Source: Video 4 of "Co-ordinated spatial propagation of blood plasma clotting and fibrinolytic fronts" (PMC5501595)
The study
The authors use a thin, unstirred layer of recalcified human plasma, in which clotting is activated by a surface carrying tissue factor (TF), and add plasminogen activators to study how fibrin formation and dissolution are organised in space and time.

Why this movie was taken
Most experiments use platelet-free plasma; this one uses platelet-rich plasma from a healthy volunteer (set to 300,000 platelets/µl), a more physiological condition. Tissue plasminogen activator (TPA) was added in vitro; the matching figure gives 14 nmol/L. Clotting is activated by immobilised TF on the inset seen as a rectangle at the top of the frame. The image is light scattering (625 nm) recorded by a CCD camera at 37°C: fibrin clot looks bright, liquid plasma black or dark grey, and the signal is taken as proportional to fibrin concentration. Single view, no fluorescent label. Recorded length 30 min in 121 frames (about 15 s per frame); playback 1 s = 150 s. No scale bar in the frames.

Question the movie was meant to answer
In platelet-rich plasma containing TPA, where and when does fibrin signal appear or change relative to the TF surface over 30 min?

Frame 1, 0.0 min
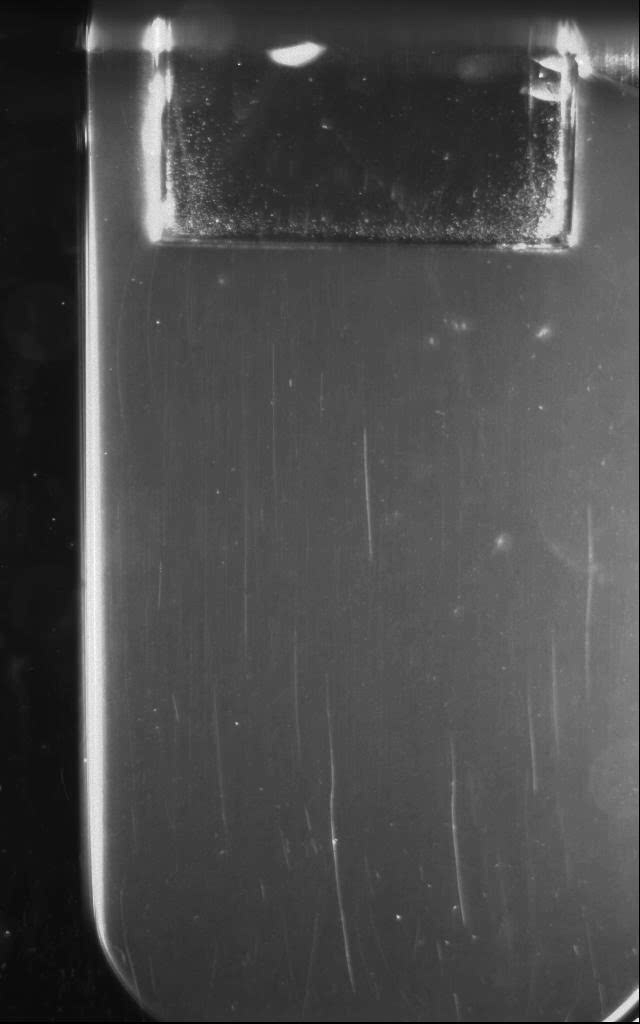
The system is a thin, unstirred layer of human platelet-rich plasma in which clot building and clot breakdown can run at once. TF on the inset binds factor VIIa, which activates factors X and IX and so starts thrombin generation. Thrombin cleaves fibrinogen to fibrin, which polymerises into a light-scattering mesh. In other work, clotting spreads beyond the TF through diffusing factor IXa and thrombin feedback on factors V, VIII and XI, while activated platelets offer phosphatidylserine membranes on which these enzyme complexes assemble. The added TPA works poorly until fibrin forms: fibrin binds both TPA and plasminogen, so plasmin arises mainly on the clot it will digest. Antiplasmin and PAI-1, some of it from platelets, oppose this. The experiment therefore asks whether fibrin can spread from the TF before lysis removes it.

At this moment the plasma appears still liquid. It scatters weakly and fairly smoothly, with no distinct fibrin layer extending from the inset's lower face. The suspended platelets probably contribute to this grey baseline, so only an increase above it should be read as fibrin. The glare along the inset edges and the fixed-looking streaks and specks are present from the start and cannot be taken as clot.

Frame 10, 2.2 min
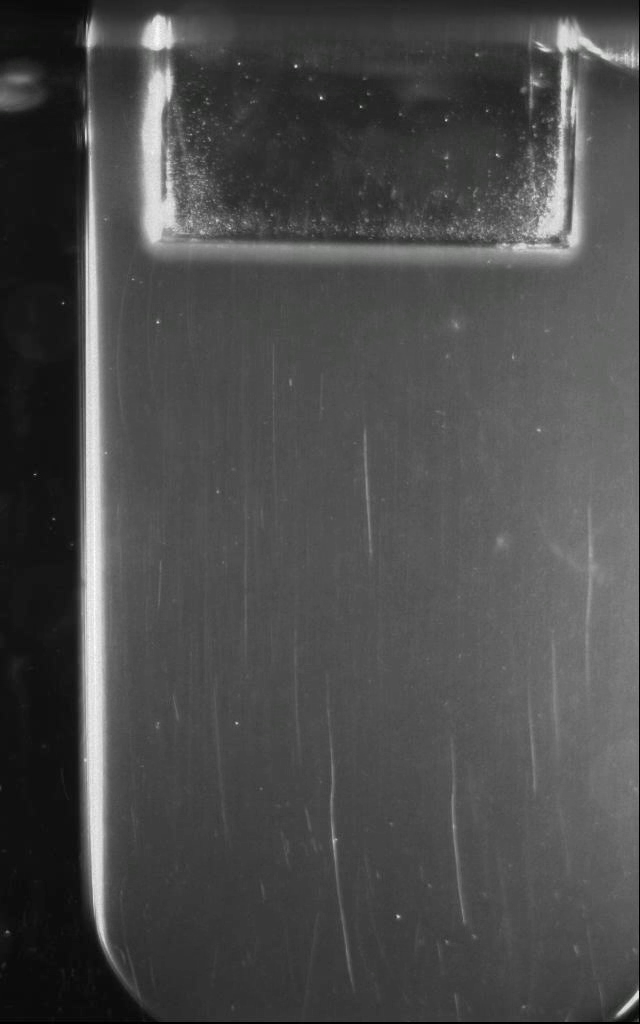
The plasma has begun to clot at the TF surface, and fibrin formation is outrunning any breakdown there. A thin fibrin layer becomes distinct along the inset's lower face by about 0.8 min, then brightens and thickens outward through 2.2 min, rounding the lower corners. The delay is short, as expected where surface TF–VIIa makes factor Xa directly: thrombin needs to pass its threshold only locally, and the nearby platelets probably help by supplying membrane for prothrombinase.

The layer is fairly even along the face and fades over a narrow outer edge, which fits activators spreading by diffusion from a uniformly active surface. Platelets settling there would be a weaker explanation, because the layer follows the face and keeps advancing. The distant plasma stays at its baseline, so clotting is not starting independently in the bulk. No part of the new layer has dimmed; plasmin may already be forming on this fibrin, but net lysis is not yet visible.

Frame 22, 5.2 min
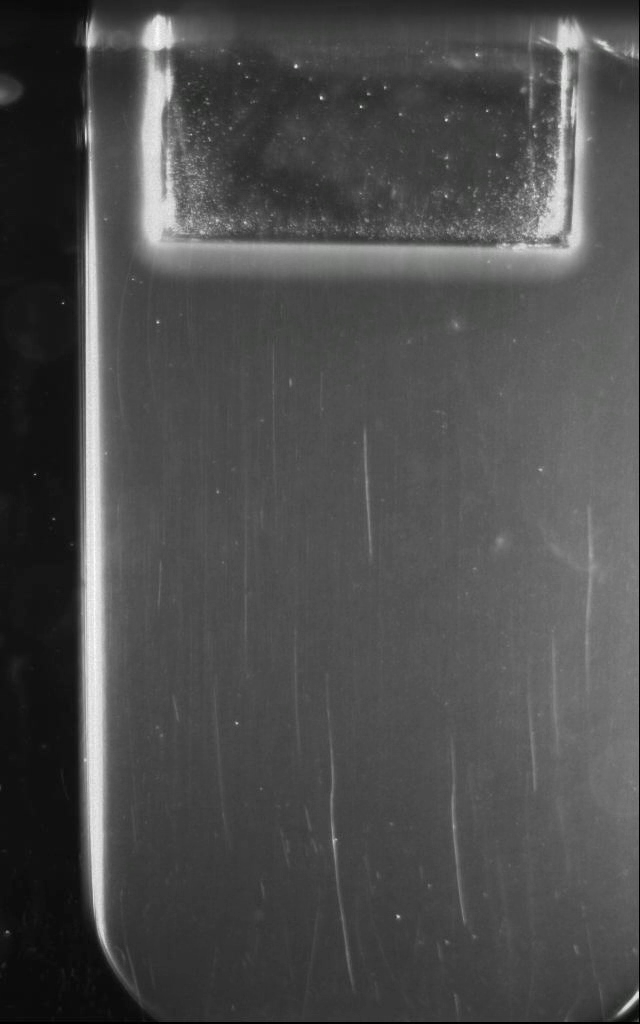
Fibrin continues to spread outward from the TF surface, and its formation still outpaces its removal. Between 2.2 and 5.2 min the layer grows to roughly one and a half to two times its earlier thickness. It advances gradually, without a sudden jump, keeping a fairly even front along the lower face and around the corners, where it also widens beside the inset. The clot is brightest next to the face and fades outward, so most fibrin has accumulated where thrombin acted earliest and longest.

As the front leaves the surface, clotting there probably depends less on factor Xa made at the TF, which inhibitors restrain, and more on diffusing factor IXa and thrombin feedback on nearby platelet membranes. The movie cannot separate these contributions. Plasma just ahead of the front now scatters about 6% less than before; platelets there may be responding to activators that run ahead of the fibrin.

The oldest fibrin shows no sustained dimming and the front does not retreat. TPA and plasminogen may be loading onto the mesh, but plasmin has not yet produced visible net lysis. Deep in the plasma, far from the TF, a tiny faint patch appears from about 3.5–4 min and drifts slowly. It may be an independent clot starting on a suspended particle, but it is too small to be sure.

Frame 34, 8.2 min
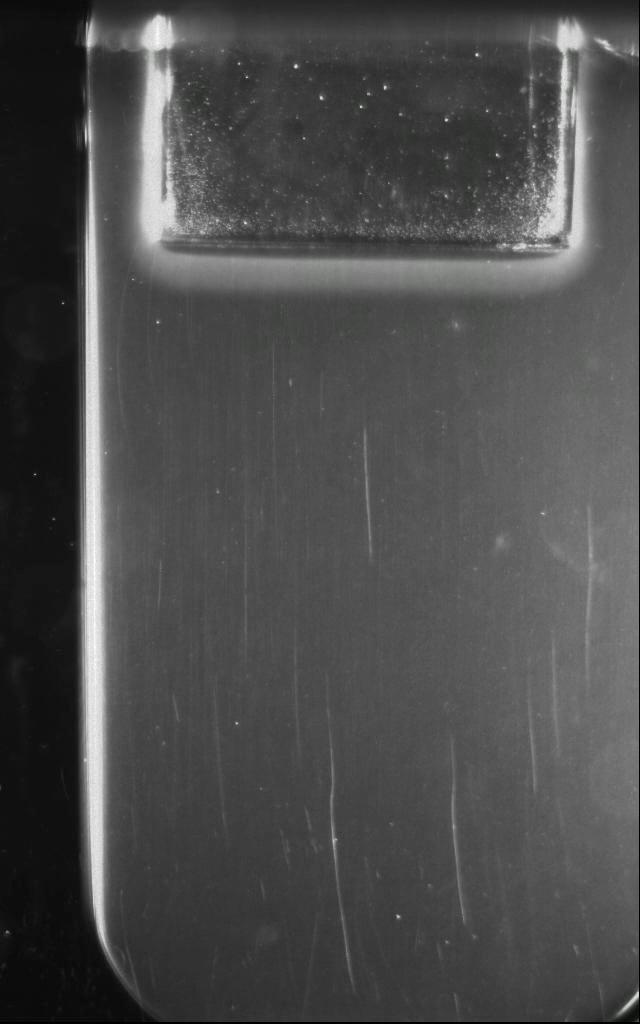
The clot now loses fibrin contact with the TF face while its outer front keeps advancing. The front moves steadily outward, but from about 7.2–7.8 min a narrow dark gap opens between face and clot. By 8.2 min it has widened, and it is deepest along the middle and tapers toward the corners, where fibrin still appears attached.

The gap fits the start of visible lysis: this fibrin is oldest and has had longest to bind TPA and plasminogen. Plasmin also exposes C-terminal lysines that bind more plasminogen, so slow loading can give way to rapid dissolution. TF itself need not promote lysis.

Detachment is a serious alternative. The gap's sharp edge and bowed shape could reflect activated platelets pulling on fibrin through αIIbβ3 and actomyosin, perhaps tearing a plasmin-weakened attachment. However, the study's platelet-free movie shows a similar gap opening from the TF face, later, so platelets are not required for it. The remaining band stays bright and similarly thick.

Separate clotting is also beginning away from the TF. The faint patch deep in the plasma has grown, and two more small ones lie beyond the inset's corner and near the right side. All drift slowly, so they probably grow around suspended material.

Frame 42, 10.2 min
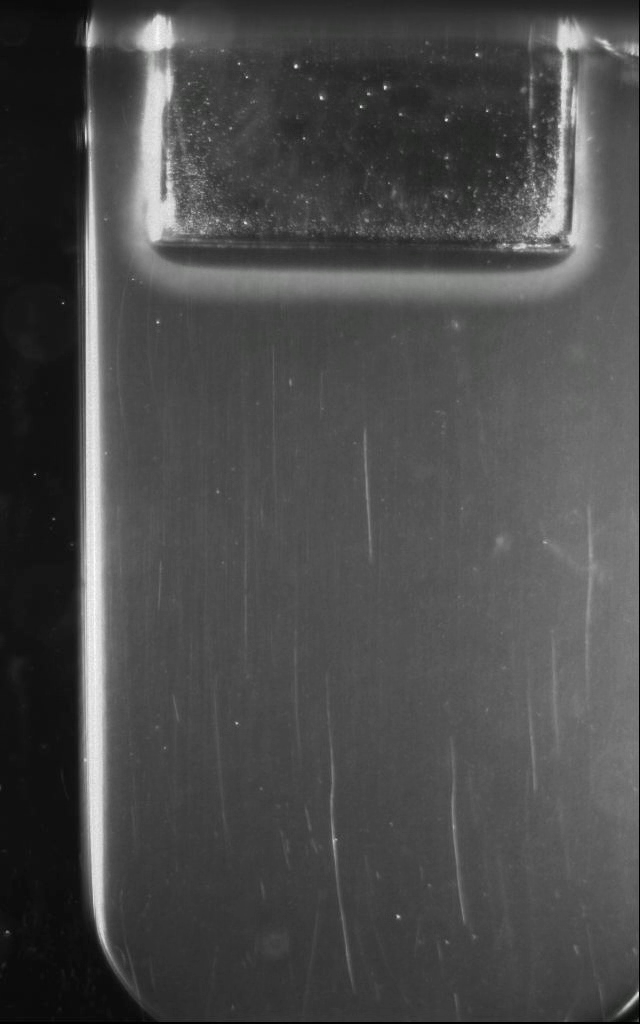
The clot is now a travelling band: fibrin is lost from its TF-facing side while new fibrin probably still forms at its outer front. From 8.2 to 10.2 min the dark gap at least doubles in depth and extends further toward the corners, steadily and without a sudden tear. The inner edge moves about 1.7 times as far as the front, so the band thins by about 14%, which favours progressive lysis over simple detachment. Plasmin probably acts mainly within a narrow zone at this sharp edge, where fibrin has had longest to bind TPA and plasminogen. TPA released from dissolved fibrin may rebind to the clot ahead; in other work, plasmin frees TPA from fibrin in this way (PMC5547096).

The gap looks clearly darker than the unclotted plasma. Lysis alone should return platelets to the liquid, so some have perhaps clumped or been carried outward with the clot. Shading by the inset is probably minor, because in the study's platelet-free movie the gap stays close to the brightness of liquid plasma. Fibrin does not reappear in the gap, consistent with local fibrinogen having been used up or degraded.

The small foci in the plasma grow while still drifting: the one beyond the inset's corner moves toward the middle, and the deep one away from the inset. Clotting outside the TF band is therefore under way, though weak.

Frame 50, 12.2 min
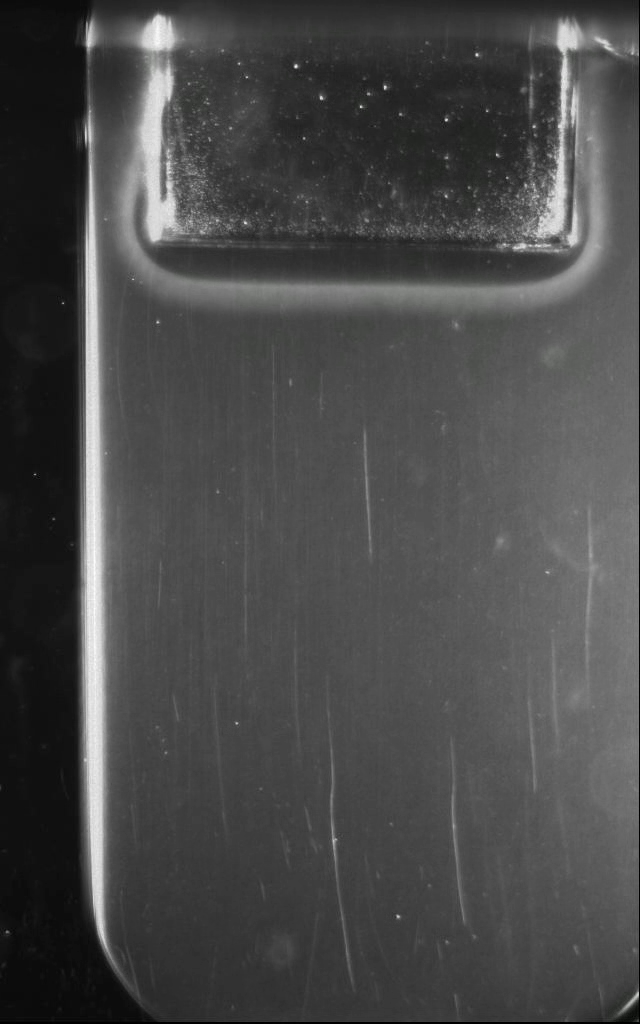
The clot is becoming a free travelling band, as fibrin loss spreads from the TF face around the corners. Between 10.2 and 12.2 min the dark gap deepens steadily and opens beside both lower corners and a short way up the inset's sides, so the corner attachments seen earlier are gone; higher up, fibrin still seems to lie against the inset. This order suggests that the corner and side clot reached the plasmin threshold later, perhaps because it formed later or bound TPA more slowly.

The inner edge moves about a third farther than the outer front, so the band narrows by roughly a tenth: lysis is still gaining on formation, but by less than in the previous interval. The loop also enlarges as it moves out, whereas platelet contraction alone should tighten it around the inset. That further favours lysis plus new fibrin ahead.

Continued advance without fibrin contact suggests that soluble factors and thrombin feedback, probably on platelet membranes, sustain the front, although activators could still diffuse across the liquid gap.

The separate foci brighten. The one beyond the corner keeps drifting, faster than the front advances, and the deep one is already faintly ring-like. Moving foci point to a trigger suspended in the plasma, such as a particle, aggregate or procoagulant vesicle, more than to the chamber wall.

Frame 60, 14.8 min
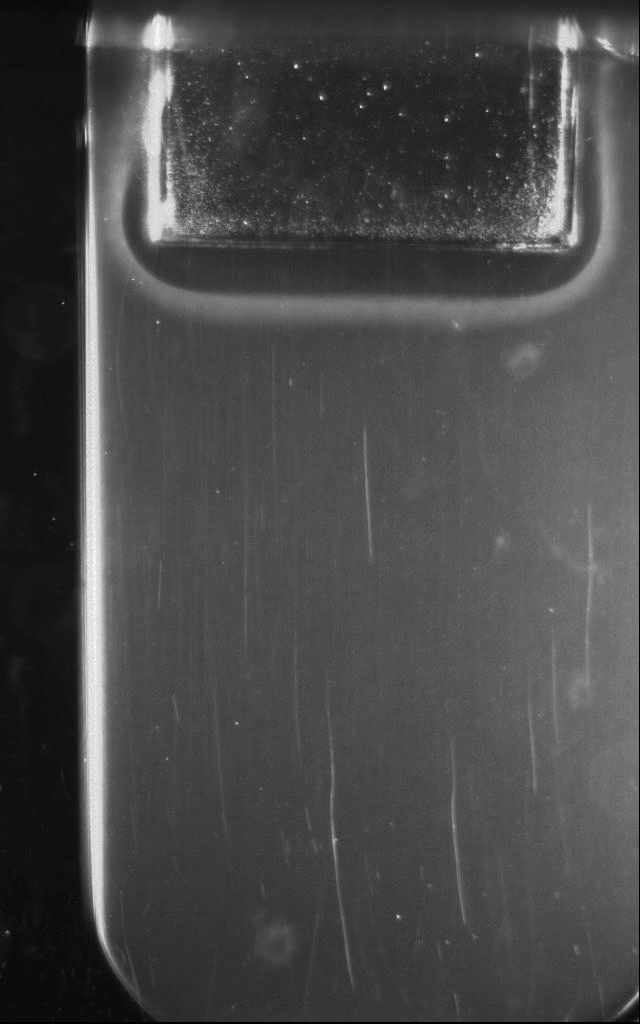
The clot travels on as a continuous band, with fibrin loss at its inner edge only slightly ahead of probable new formation at its outer edge. From 12.2 to 14.8 min both edges move smoothly away from the TF face. The band narrows by about a tenth and also dims, so it holds roughly a fifth less fibrin signal than at 12.2 min. The fibrin gap climbs further up both sides of the inset, showing that the later-dissolving side clot follows the same inside-out order.

Lysis seems tied to fibrin age: the inner edge reaches a given place about 6 min after the front passed it, close to the delay at the TF face. Each new layer probably needs this time to bind TPA and plasminogen and generate enough plasmin to dissolve. Liberated TPA and plasmin could also reach the next layer, although free plasmin is restrained by antiplasmin. No fibrin returns behind the band despite the nearby TF.

Ahead of the band, independent clotting is now clear. The focus beyond the inset's corner is larger and ring-like, and its drift is slowing. The deep focus and the one near the right side have also brightened, and another is just becoming detectable between the band and the far end.

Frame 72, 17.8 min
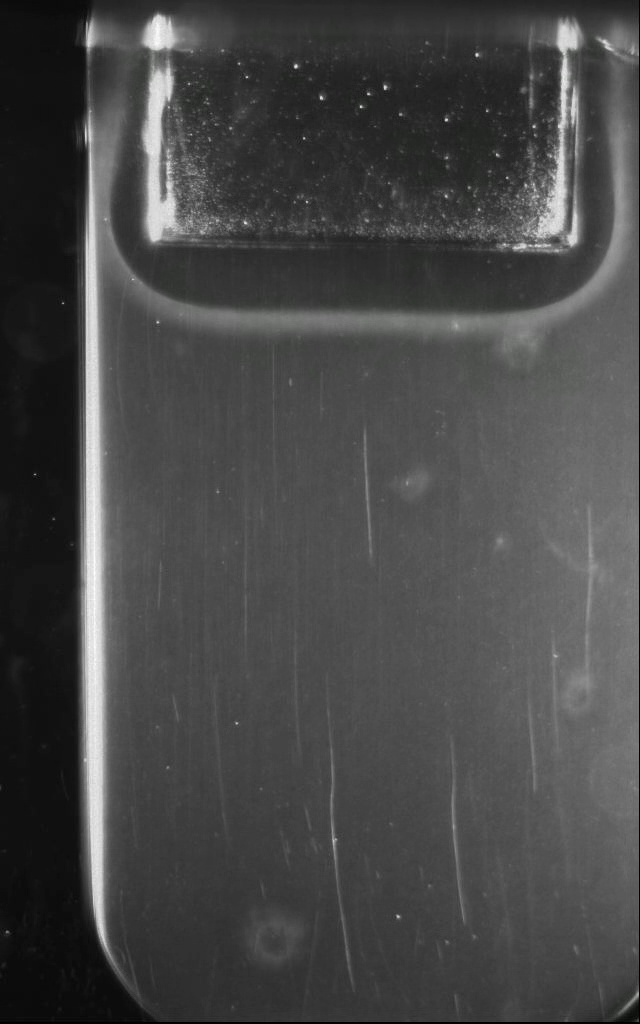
Independent clotting strengthens in the plasma while the TF-initiated band keeps travelling. The rounded focus ahead of the band enlarges into a ring and starts to merge with it by 17.8 min. Another, barely detectable at 14.8 min, becomes distinct between the band and the far end. The focus near the right side brightens, and the deep one more than doubles in radius.

The focus ahead of the band, which had been drifting, has almost stopped, although a small speck elsewhere still moves. It has perhaps grown enough to anchor across the thin layer. Earlier drift suggests that the foci began on suspended material, such as procoagulant platelets, aggregates or microparticles, rather than on the chamber wall or as fragments shed by the band. In other work, isolated clots in platelet-free plasma were traced to microparticles that activate the contact pathway together with factors IXa and XIa (PMC3909194).

The deep focus is ring-like with a dimmer centre, which may be the same inside-out lysis in miniature, although a hollow platelet aggregate is possible.

The main band still dissolves from within while advancing slowly outward. It narrows slightly, and the gap reaches higher along the inset's sides.

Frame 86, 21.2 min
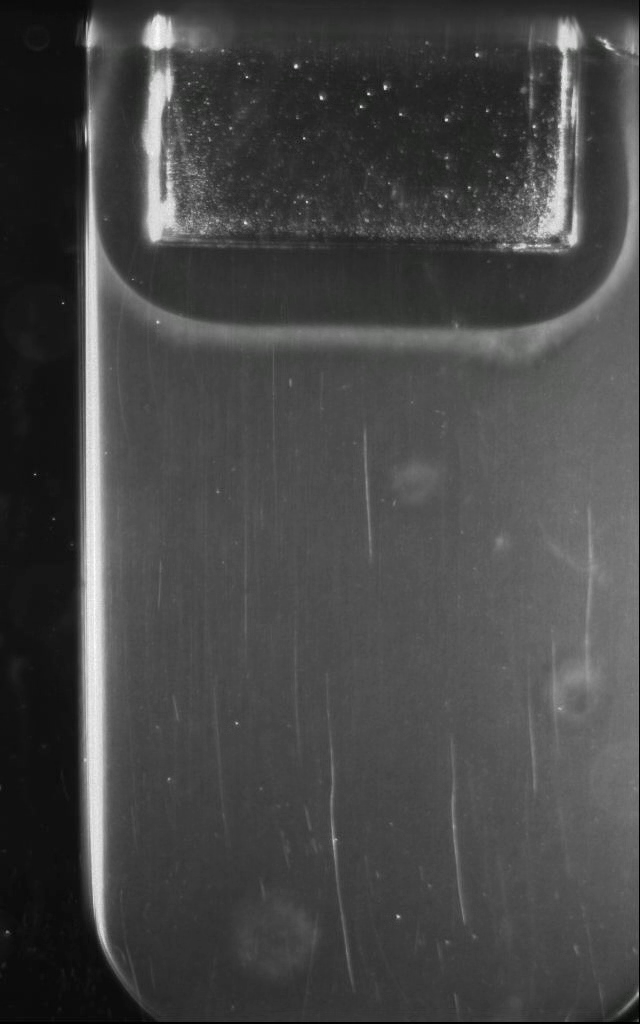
Fibrin formation and lysis keep moving outward together, and the band is now overtaking the focus ahead of it. That focus fuses with the band near the inset's corner yet stays in place, with its dimmer centre still visible, while the band's inner edge advances smoothly toward it. A clot pushed or pulled outward as a whole should have displaced the focus, so this strengthens turnover, new fibrin ahead and lysis behind, over bodily movement.

The separate foci widen without clear drift and become more diffuse. The far one grows into a broad, faint ring, and the one near the right side also becomes more ring-like. This fits small waves of clotting followed by central lysis, and weakens the hollow-aggregate idea, though their centres never become as dark as the main gap.

Beside the inset, the gap has nearly reached the left chamber wall and little fibrin remains there, probably because no fresh plasma lies beyond to replace what plasmin removes.

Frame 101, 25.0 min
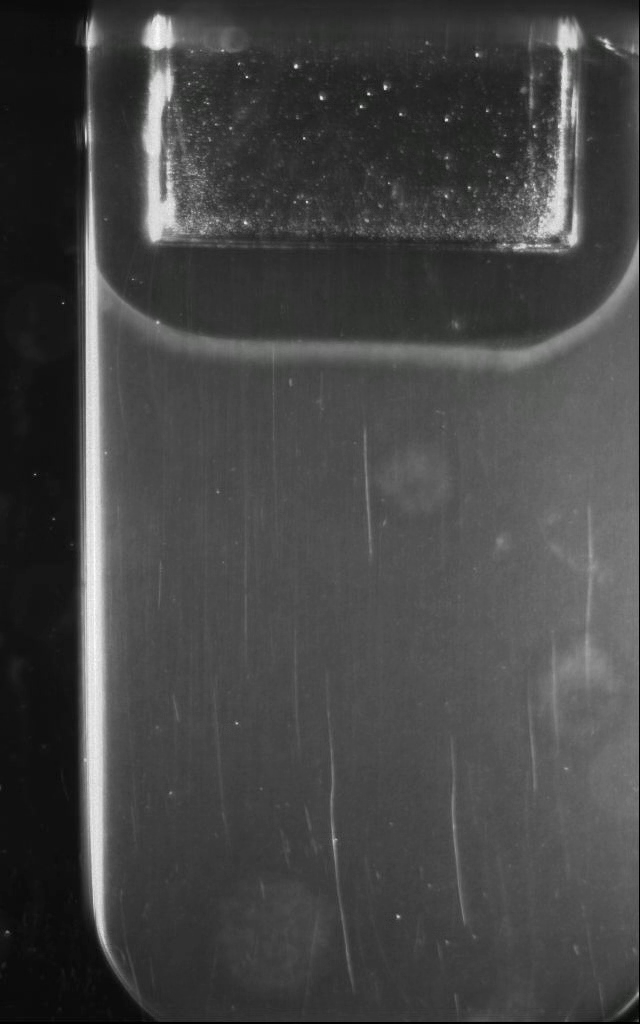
The travelling band absorbs the focus ahead of it, and the two merge into one continuous clot. The focus's inner rim, lying between its dim centre and the main gap, thins to a faint strand by about 23 min and is gone by about 24.5 min. Its outer rim survives as an outward bend in the band near the inset's corner. Such merging resembles colliding waves: neither clot re-forms behind the other, probably because fibrinogen there is already consumed or degraded and only the outer side still meets fresh plasma.

Elsewhere the band moves outward at nearly constant width, so formation and lysis remain closely matched.

The separate foci spread around fixed centres but differ in form. The one between the band and the far end is now a ring with a dim centre, and the one near the right side is brighter on its TF-facing side. The deep one loses its ring: the rim fades, the centre brightens slightly, and it becomes a broad, even disc. Its peak is weaker, but its total extra scattering keeps rising, so weak clotting is spreading faster than lysis removes it. A growing thin shell of fibrin, seen face on over a partly dissolved core, could give this look. The centres stay brighter than the main gap, perhaps because each focus occupies only part of the plasma's depth. A new small focus also appears toward the right side.

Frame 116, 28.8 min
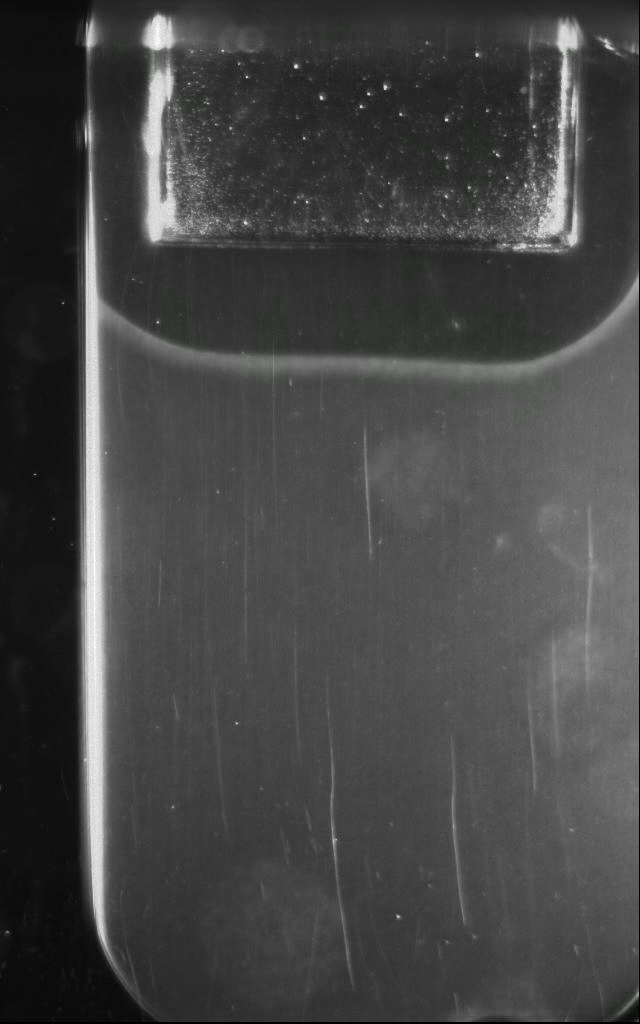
The travelling band keeps renewing itself, with plasmin removing fibrin at its inner edge almost exactly as fast as clotting adds it in front. Both edges advance by nearly the same distance between 25.0 and 28.8 min, so the band's width hardly changes. The front has kept the same pace since about 18 min, so thrombin generation shows no sign of failing with distance from the TF. Fibrin now lasts about 5.5 min at any one place before it dissolves.

The outward bend left by the absorbed focus smooths into the band's curve. Diffusion can do this, because activators disperse from a bulging front and concentrate in the hollows beside it.

The remaining foci keep widening around fixed centres as faint patches, and the small new focus toward the right side becomes more distinct, so local clotting has not stopped. None forms a lasting dense clot. At the far end, a patch that had brightened until about 27 min begins to darken in its middle, as though clotting there is also giving way to lysis from inside.

Fibrin still does not return at the TF face, over 20 minutes after it first dissolved there, so active TF alone cannot rebuild a clot once local fibrinogen is probably spent.

